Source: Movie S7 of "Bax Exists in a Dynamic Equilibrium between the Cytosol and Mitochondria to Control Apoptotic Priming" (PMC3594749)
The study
The authors use live-cell spinning-disk confocal imaging, with photobleaching and photoactivation, to follow how Bcl-2 family proteins, which control apoptosis, are distributed between the cytosol and mitochondria in cultured mouse cells.

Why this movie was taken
It tests whether the proapoptotic protein Bax affects the behaviour of the antiapoptotic protein Bcl-XL. The cells are mouse embryonic fibroblasts lacking both Bax and Bak, transiently expressing Bcl-XL tagged with the red fluorescent protein mRFP. Left panel: a cell expressing mRFP-Bcl-XL alone. Right panel: a cell also expressing GFP-Bax. Both panels show only the mRFP-Bcl-XL signal, in greyscale; GFP-Bax is not shown. The method is FRAP: a region of the cell is bleached with a laser and its fluorescence is then followed; any signal returning there comes from unbleached protein moving in. The bleached region is not marked in the first and last frames. Images were probably taken every 5 s, as in the related FRAP experiment; no clock or scale bar is visible in those frames.

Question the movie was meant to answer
After bleaching, does Bcl-XL fluorescence return to the bleached region, how much and how fast, and does this differ between cells with and without added Bax?

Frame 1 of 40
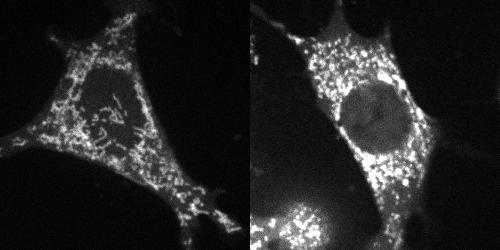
Bcl-XL is an antiapoptotic Bcl-2 protein with a hydrophobic C-terminal tail that anchors it in the outer mitochondrial membrane, where it restrains Bax and Bak from permeabilising that membrane and releasing cytochrome c. Earlier work indicates that Bcl-XL can also shuttle Bax back to the cytosol. These fibroblasts lack Bax and Bak, so the Bax-free cell shows Bcl-XL behaviour without either effector, while the other cell has GFP-Bax added back. Bleaching will test how readily Bcl-XL on mitochondria is replaced, either by exchange through a cytosolic pool or by diffusion along connected membranes.

In both cells mRFP-Bcl-XL is now concentrated on mitochondria, with no obvious bleached gap, so this is probably the pre-bleach state. A weaker diffuse signal fills the cytoplasm and the nucleus, consistent with a soluble pool, though out-of-focus light may contribute. In the Bax-free cell the mitochondria are short, winding tubules, some lying over or under the nucleus. In the Bax-expressing cell they are mostly round and fragmented, packed around the nucleus. Bax, high Bcl-XL expression or cell-to-cell variation could explain this. Both cells remain spread, without blebbing or shrinkage, so neither shows overt apoptosis. Separate mitochondria would limit refilling along membranes, making cytosolic exchange the more likely route there.

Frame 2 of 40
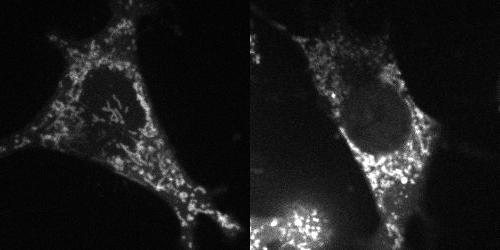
The bleach has now destroyed mRFP signal in a defined group of mitochondria in each cell. In the Bax-expressing cell, mitochondria across the cytoplasm beyond one end of the nucleus fall to about 17% of their earlier signal, while those at the opposite end remain bright. In the Bax-free cell, a smaller but equally clear patch beside and below the nucleus falls to about 24%, and a hooked tubule lying over or under the nucleus nearly disappears. The loss is photochemical: Bcl-XL has probably not left these membranes, but part of it is now invisible. The weak signal left could be incomplete bleaching or protein that has already arrived.

The diffuse nuclear signal also drops, by roughly 40% in the Bax-free cell and nearly half in the other, whereas a neighbouring cell loses only about a tenth. The drop reaches the far end of the Bax-expressing cell's nucleus, which favours a mobile soluble pool that lost fluorescence as molecules passed through the bleached zone, although less out-of-focus light could contribute.

Both cells therefore have bleached mitochondria and unbleached donors. No recovery can be judged yet.

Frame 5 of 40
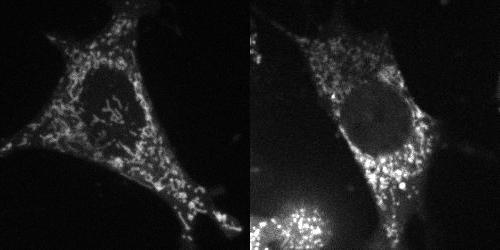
Unbleached mRFP-Bcl-XL is already reaching bleached mitochondria in both cells. Over about 15 s, if frames are 5 s apart, bleached mitochondria in the Bax-free cell rise from about 24% to 41% of their original signal, and those in the Bax-expressing cell from about 17% to 26%. In the Bax-free cell the return is local: tubules beside and below the nucleus reappear while unbleached tubules dim slightly. The hooked tubule over or under the nucleus refills faintly along its length, although the membrane around it was bleached too.

In the Bax-expressing cell, faint puncta and short profiles reappear across the dim cytoplasm rather than as a front spreading from the bright mitochondria. Return at scattered places in both cells fits delivery through the cytosol, where Bcl-XL leaves one outer membrane and inserts into another. In other fibroblasts lacking Bax and Bak, mitochondrial GFP-Bcl-XL likewise recovers rapidly by exchange with a soluble pool (PMC9613888).

The early gain is larger in the Bax-free cell, but its bleached area is smaller, and this is one cell of each kind. Neither cell shrinks or blebs.

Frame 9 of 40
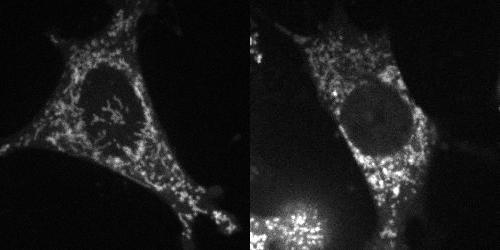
Bcl-XL continues to move onto bleached mitochondria in both cells, and the Bax-free cell stays ahead. Over these roughly 20 s, assuming 5 s frames, its bleached mitochondria rise from about 41% to 51% of their original signal, against about 26% to 31% in the Bax-expressing cell. The gain has slowed in both, as expected when an exchangeable fraction begins to fill.

In the Bax-free cell, individual tubules beside and below the nucleus can be followed again, and the hooked tubule over or under the nucleus regains about a third of its signal. The middle of the bleached patch gains alongside its edges, which fits supply from the cytosol better than an inward spread along membranes alone. In the Bax-expressing cell, puncta and short profiles also brighten throughout the dim cytoplasm without an advancing front.

Mitochondria at the opposite end of the Bax-expressing cell lose nearly a tenth of their signal, as expected if they donate Bcl-XL, though imaging bleaching and movement could contribute. They remain much brighter than the bleached ones, so much of the Bcl-XL there has not been exchanged.

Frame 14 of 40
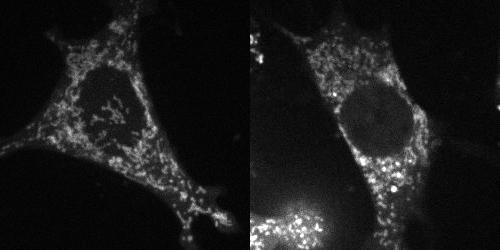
Exchange of mRFP-Bcl-XL is narrowing the difference between bleached and unbleached mitochondria in both cells. Over about 25 s, if frames are 5 s apart, bleached mitochondria in the Bax-free cell reach about 57% of their original signal, and those in the Bax-expressing cell about 36%. Measured against each cell's own unbleached mitochondria, which corrects for much of the imaging loss, the values are about 69% and 52%.

In the Bax-free cell, total fluorescence has barely changed since the bleach, so the gain beside and below the nucleus is mainly Bcl-XL redistributing within the cell. Tubules there now form a visible network again, and the hooked tubule over or under the nucleus is nearly half restored.

In the Bax-expressing cell, the bleached mitochondria brighten as scattered puncta, while the donor population loses some intensity and resolves into separate, round mitochondria. Gain on one side with loss on the other fits Bcl-XL leaving outer membranes, crossing the cytosol and reinserting, although imaging bleaching and rearrangement add to the donor loss. One very bright round body, present since the start, now stands apart from the donor cluster as its neighbours dim. It is perhaps a swollen or clustered mitochondrion.

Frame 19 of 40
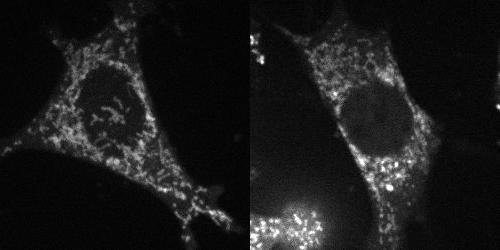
Recovery of mRFP-Bcl-XL is levelling off in both cells, with the Bax-free cell still closer to its unbleached mitochondria. Over these 25 s or so (at 5 s per frame), its bleached mitochondria gain a few percent and reach about 61% of their original signal. The hooked tubule over or under the nucleus regains about half its signal. A fast early phase followed by this slow approach suggests that part of the Bcl-XL exchanges readily and part stays on the membrane much longer.

In the Bax-expressing cell, bleached mitochondria edge up to about 38%. Their difference from the donor side narrows further, about equally through this small gain and through donor dimming. Imaging bleaching probably hides some delivery here. The donor mitochondria thin out and rearrange, especially in the tail, so movement may account for some of their loss. The diffuse nuclear signal remains low, consistent with only a small soluble pool between membranes.

The very bright round body drifts slightly, stays bright and looks a little elongated at the end. Its centre is at the display limit, so small losses of Bcl-XL from it could not be seen.

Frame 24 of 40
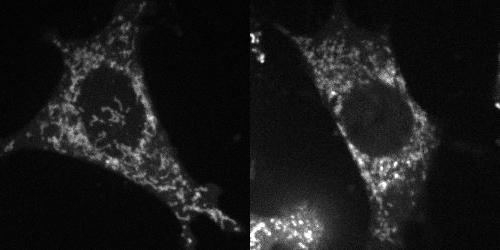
Net redistribution of mRFP-Bcl-XL is now small in both cells. Over about 25 s (at 5 s per frame), bleached mitochondria in the Bax-free cell hold near 60% of their original signal, and those in the Bax-expressing cell near 38%. In the Bax-expressing cell they hold steady while donor mitochondria and the neighbouring cell both dim. This suggests that delivery through the cytosol roughly offsets imaging bleaching, and that the corrected recovery still creeps upward.

The Bax-free cell has kept most of its early gain: tubules beside and below the nucleus are again a prominent group, regrouping as they bend. The hooked tubule over or under the nucleus stays at about half its original brightness, so much of its Bcl-XL has not been replaced by fluorescent molecules.

In the Bax-expressing cell, the very bright round body moves toward the perinuclear cluster and dims slightly, looking less compact, but it remains among the brightest structures. A tilt or focus change is as likely as Bcl-XL leaving its membrane. Mitochondria in the tail also shift and become more punctate, so local intensity there is a poor measure of exchange.

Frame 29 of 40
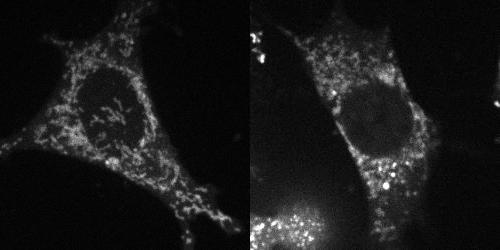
In both cells mRFP-Bcl-XL on bleached mitochondria is close to a plateau. Over about 25 s (at 5 s per frame), the bleached group in the Bax-free cell gains only a few percent, reaching about 63% of its original signal. The bleached group in the Bax-expressing cell shows little net change at about 38%. Relative to each cell's unbleached mitochondria, these are about 82% and 67%, so both recoveries are partial and the Bax-expressing cell's is lower.

In the Bax-expressing cell, donor mitochondria fade by nearly a tenth, so most of the remaining contrast comes from a few bright round bodies. The neighbouring cell also dims by nearly as much, so imaging bleaching or focus probably explains much of this loss rather than Bcl-XL leaving. The large round body becomes compact again without moving far, and a smaller neighbour sharpens too, which favours small changes in tilt or focus.

In the Bax-free cell, tubules bend into curved profiles below the nucleus and regroup along its edge. A dense group gathers beside the nucleus within the bleached area, so crowding may add to the small late gain. Neither cell shrinks or blebs.

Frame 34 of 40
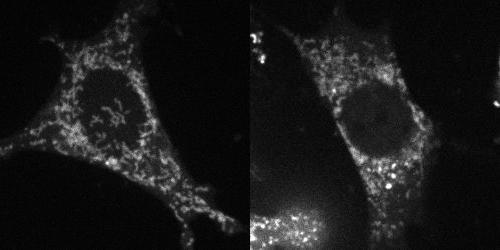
The two cells hold different plateaus of mRFP-Bcl-XL recovery. Over about 25 s (at 5 s per frame), bleached mitochondria in the Bax-free cell edge up to about 65% of their original signal, while those in the Bax-expressing cell change position but stay near 38%. Relative to unbleached mitochondria, the values are about 84% and 68%. Mitochondria at the Bax-expressing cell's opposite end are now only modestly brighter, apart from a few round bodies. The largest ends smaller and dimmer than in any earlier frame. Bcl-XL loss, imaging bleaching or movement out of focus could each cause this.

In the Bax-free cell, mitochondria beside the nucleus extend toward the side protrusion as longer tubules, probably carried along microtubules by motor proteins. A fine strand briefly links mitochondria over or under the nucleus to those at its edge, then disappears, perhaps a thin membrane tubule passing through focus. Such contacts could let Bcl-XL diffuse along membranes, but this one appears after most of the recovery, so it cannot explain the early return. Diffusion along other connected tubules may still have contributed there.

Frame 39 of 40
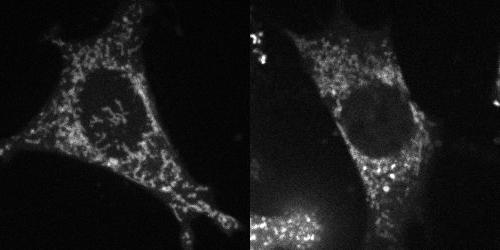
Both cells stay near their plateaus of mRFP-Bcl-XL recovery. Over about 25 s (at 5 s per frame), the bleached mitochondria of the Bax-free cell remain at about two-thirds of their original signal, while those of the Bax-expressing cell hold near 38% and a few donor bodies still stand out. Relative to unbleached mitochondria, recovery is about 84% in the Bax-free cell and 68% in the other, both nearly unchanged. This fits a readily exchanging fraction that has largely equilibrated, leaving a slower or retained fraction that is larger in the Bax-expressing cell. Binding to Bax on the membrane could retain Bcl-XL, but one pair of cells cannot establish that.

The largest round body dims markedly for a frame, then brightens again within about 5 s. So quick a reversal favours movement through focus over Bcl-XL leaving and returning.

In the Bax-free cell, mitochondria below the nucleus and toward a protrusion rearrange into longer, curved tubules with open gaps between them, while those along one nuclear edge align into a tighter band. Motor-driven transport, perhaps with fusion, could do this. Tubules over or under the nucleus barely move. Neither cell shows overt apoptosis.

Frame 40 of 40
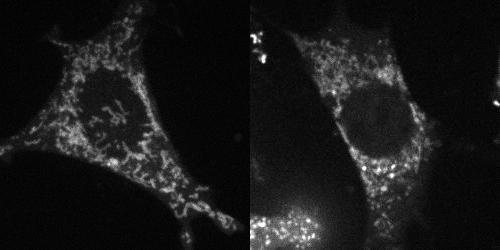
Over this single interval, about 5 s at the assumed rate, the distribution of mRFP-Bcl-XL does not measurably change in either cell. Bleached mitochondria stay at about two-thirds of their original signal in the Bax-free cell and just under two-fifths in the Bax-expressing cell. Among the latter's donor mitochondria, the largest round body dims and looks less compact, while a smaller one near the cell edge looks a little brighter. Opposite changes in near neighbours fit small movements through the focal plane better than Bcl-XL passing between them. In the Bax-free cell, tubules toward the protrusion shift slightly and those over or under the nucleus keep their arrangement.

The series therefore ends with partial recovery in both cells, probably mainly by exchange through the cytosol. The Bax-expressing cell recovers less and, after allowing for imaging loss, somewhat more slowly. This is the direction expected if Bax helps hold Bcl-XL on the membrane, and it gives no sign that Bax speeds exchange here. Different bleach sizes, expression levels and mitochondrial shapes could also produce it. Neither cell shows overt apoptosis.

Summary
Bcl-XL sits in the mitochondrial outer membrane. It can be replaced there by cytosolic exchange or by diffusion along connected mitochondria. Times assume 5 s per frame. At the start, mRFP-Bcl-XL marks short, winding tubules in the Bax-free cell and mostly round, fragmented mitochondria in the Bax-expressing cell. By about 5 s (frame 2), the bleach has dimmed a patch beside and below the nucleus of the Bax-free cell to about 24% of its original signal, and mitochondria beyond one end of the Bax-expressing cell's nucleus to about 17%. The diffuse nuclear signal drops in both. Fluorescence then returns in both, fastest in the first 20 to 60 s and without an advancing front, which suggests delivery mainly through the cytosol. By the end (195 s), bleached mitochondria reach about 67% in the Bax-free cell and 38% in the Bax-expressing cell. Unbleached mitochondria dim meanwhile, more so in the Bax-expressing cell, where imaging bleaching contributes. Neither filmed cell shrinks or blebs.

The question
Bcl-XL fluorescence returns partially in both cells. Without correction, about 55% of the lost signal returns in the Bax-free cell and about 25 to 30% in the Bax-expressing cell, with similar half-times of roughly 20 to 25 s. Measured against each cell's unbleached mitochondria, the recovered fractions are about 70 to 80% and 60%, with half-times of roughly 30 s and 45 s. The Bax-expressing cell therefore recovers less by every measure, and more slowly after correction. This fits Bax helping to retain Bcl-XL on mitochondria and gives no sign that it speeds exchange. In the same kind of knockout cells, others found that GFP-Bcl-XL recovers rapidly and that binding of BH3-only proteins slows it (PMC9613888); Bax might act similarly, but that is a guess. One cell of each kind, with different bleach sizes and mitochondrial shapes, cannot establish the effect. Many cells matched for expression and bleached area would be needed.

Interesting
First, a hooked tubule over or under the Bax-free cell's nucleus nearly vanishes with the bleach, regains about a third of its signal by frame 9 and about half by frame 19, then stays there. Its surroundings were bleached too, so cytosolic supply is likely, though a hidden membrane connection is possible. In the paper's companion FRAP movie, a bleached matrix marker did not recover while GFP-Bcl-XL did, so mitochondrial movement alone did not refill that area. A matrix marker in these cells, or bleaching of single isolated mitochondria, would test this here.

Second, the nuclear signal falls at once by roughly 40% in the Bax-free cell and nearly half in the other (frames 1 and 2), but only about a tenth is lost from a neighbouring cell. A mobile soluble Bcl-XL pool probably passed through the bleached zone. Confidence is moderate, because out-of-focus light could contribute. Photoactivating mitochondrial Bcl-XL and measuring its arrival in the nucleus would test it.

Third, mitochondria are fragmented in the Bax-expressing cell but tubular in the Bax-free cell (frame 1). Bax, the Bcl-XL level or cell-to-cell variation could explain this, and connected tubules might also help the Bax-free cell refill. Scoring shape and recovery together across many cells would separate these effects.

